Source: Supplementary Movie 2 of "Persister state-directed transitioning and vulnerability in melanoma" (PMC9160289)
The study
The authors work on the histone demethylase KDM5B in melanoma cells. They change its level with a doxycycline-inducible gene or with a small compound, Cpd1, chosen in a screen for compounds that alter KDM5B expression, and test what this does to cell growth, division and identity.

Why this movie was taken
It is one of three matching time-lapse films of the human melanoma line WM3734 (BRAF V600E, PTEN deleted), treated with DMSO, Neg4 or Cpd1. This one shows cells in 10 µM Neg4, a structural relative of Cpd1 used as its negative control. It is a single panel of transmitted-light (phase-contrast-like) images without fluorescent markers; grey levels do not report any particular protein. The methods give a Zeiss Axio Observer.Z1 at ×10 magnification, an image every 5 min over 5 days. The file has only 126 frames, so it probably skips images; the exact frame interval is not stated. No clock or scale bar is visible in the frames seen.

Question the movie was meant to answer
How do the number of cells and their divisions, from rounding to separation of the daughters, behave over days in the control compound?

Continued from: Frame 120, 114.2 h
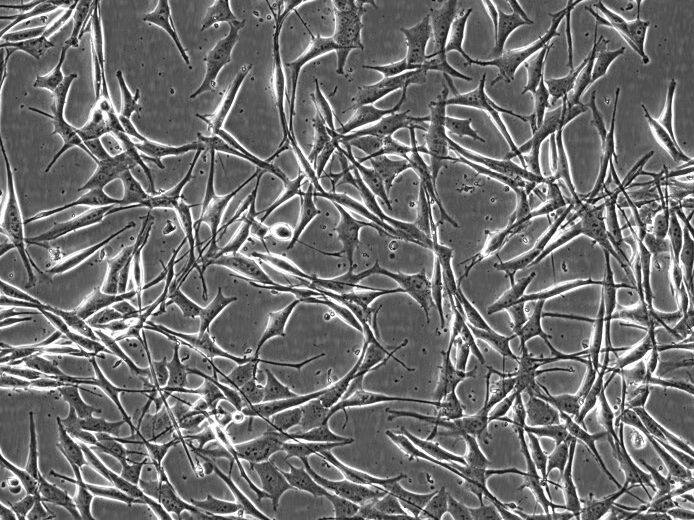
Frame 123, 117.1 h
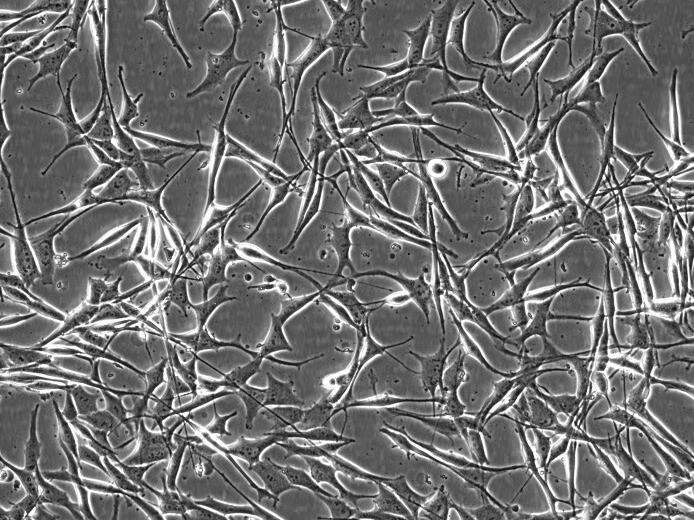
The cells keep running through mitosis in Neg4, completing divisions begun at 114.2 h and starting a few more. The ball in the central gap has left its place by 115.2 h, and bright, ragged bodies now sit on the adjoining bundle; one is still rounded at 116.2 h and flat cells remain by 117.1 h. It was probably drawn back along its tether while dividing. The upper-left cell has re-spread by 115.2 h, favouring re-attachment.

Entry stays brisk: a ball at right is visible only at 115.2 h, and another, below the central gap, only at 116.2 h. A smooth ball has newly appeared in the upper-central gap by 117.1 h, while a bright, ragged body near the lower bundle could be dividing or blebbing. Tiny spindle-like bodies in the central gap shrink into beads, perhaps dying fragments.

The left-edge spindle never visibly rounds and keeps its long tail, so its earlier retraction was more likely migration than mitotic entry.

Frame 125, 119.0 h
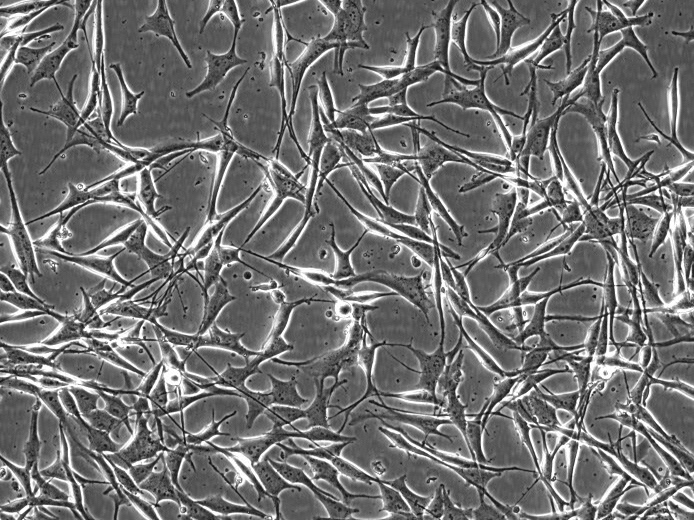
The cells are still cycling in Neg4 as the film nears five days, and mitosis remains as quick as on the first day. The upper-central ball shows it: smooth at 117.1 h, it is a bright, ragged doublet at 118.1 h and flat cells occupy the spot by 119.0 h. A spread cell beside the left-edge spindle rounds by 118.1 h, and by 119.0 h small spread cells, probably its daughters, stand there. A round body in the upper-left network at 118.1 h also flattens within the hour; the much smaller bright bead near it persists and is probably debris. The ragged body near the lower bundle has re-spread, so it was most likely dividing, not dying.

Three clear balls stand out at 119.0 h: one below the central bundle, one at lower left and one at right, which replaces a ragged, blebbing body and could be dying. Entry therefore continues in crowded places, though overlap hides any modest late slowing. The beads in the central gap barely change, favouring debris.

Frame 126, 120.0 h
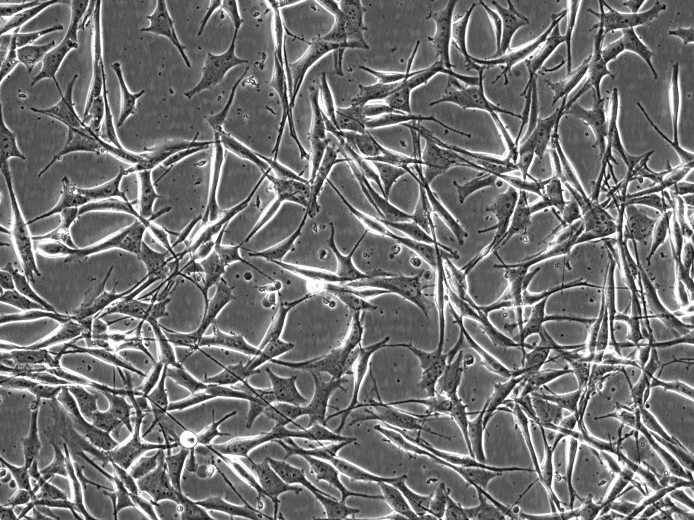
The cells are still dividing in the last frame, day five in Neg4. The tethered lower-left ball has left its place by 120.0 h, and a smooth ball now sits where its long fibre had been anchored. The same mitotic cell probably recoiled along the fibre, as cortical tension pulled it toward its remaining adhesion, although a neighbour could have rounded there while the first flattened. Likewise, the ball below the central bundle is replaced by a bright, ragged body on the bundle, probably the same cell drawn in while cleaving. The right-hand ball is gone; its fate is unresolved.

One earlier inference needs tempering: a steady 35 h doubling from 35 cells would give about 375 now, and I can make out perhaps 220–270. Overlap and emigration hide some, but growth may have slowed late. Mitoses still pass quickly, so any slowing more likely reflects longer interphases, fewer cycling cells or some loss than mitotic arrest.

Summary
WM3734 melanoma cells, driven by BRAF V600E and PTEN loss, alternate between spread, migrating interphase and brief, rounded mitosis. About 35 mostly separate cells at 0 h became roughly 85–95 by 46 h, 140–160 by 77 h and perhaps 220–270 at 120 h. Divisions were out of step. By 7.7 h two neighbours had rounded, and four spread cells stood there by 10.6 h. Later, cells often went from spread to ball to cleaving doublet to flattened daughters within two to three hours, probably as Cdk1 activity first loosened adhesions [PMC9106588] and stiffened the cortex, then fell. Mitotic cells were unusually numerous at 87–88 h and 100.8 h and scarce at 105.6 h, probably by chance. As free surface shrank, the cells built bundles, streams and a branching network that kept remodelling, probably through migration and contact guidance. Rounding continued inside crowded areas until the end. A few cells probably died: one at the top edge stayed round and blebbed from 24.0 to 34.6 h, and one on the right stayed shrunken from 51.8 h until it blistered at 59.5 h. Many other ragged bodies proved to be dividing.

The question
The movie answers partly. In Neg4, cell number rises about six- to eightfold over five days (compare 0, 76.8 and 120.0 h), with a doubling near 35 h until roughly 85–95 h; the area covered by cells rises from about 13% to 76%. Later counts fall below the early pace, but overlap and border crossings prevent a firm claim of slowing. Rounding generally leads to separated, re-spread daughters, as at 86–89 h in the central gap and 99.8–102.7 h on the right, and no general mitotic arrest is evident. Frames roughly an hour apart cannot time mitosis precisely or reveal small delays. In the companion films, covered area rises from about 9% to 73% in DMSO but only from 12% to 49% in Cpd1, so Neg4 resembles DMSO. Area is only a proxy for cell number, and this compares one field each.

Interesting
1. Mitotic cells often keep a tether. A left-network cell rounded while attached, and probable sisters lay along its old line by 112.3 h; a ball apparently recoiled along its fibre by 120.0 h. Adhesion memory may place daughters; in other cells retraction fibres carry a memory of interphase shape [PMC7614879]. Moderately sure; test with integrin and actin reporters, laser-cut fibres and frequent imaging.

2. Cycle lengths vary, apparently even between sisters. Two likely sisters born near 5 h divided at about 35.5 and 51 h. The upper-right lineage rounded at 49.9 and 75.8 h, about 26 h apart, yet its broad, flat cell looked as quiet as one on the right that did not round for about 30 h. These differences could reflect slow-cycling states, perhaps linked to KDM5B, or chance delays or larger, polyploid cells. Variation is fairly certain, its cause unknown; test by lineage tracking with KDM5B and FUCCI reporters and DNA-content staining.

3. Growth may slow late without mitotic arrest. Longer interphases, death, emigration or hidden cells could explain this. Low confidence; test with nuclear tracking, EdU and death dyes, fresh medium and different seeding densities.

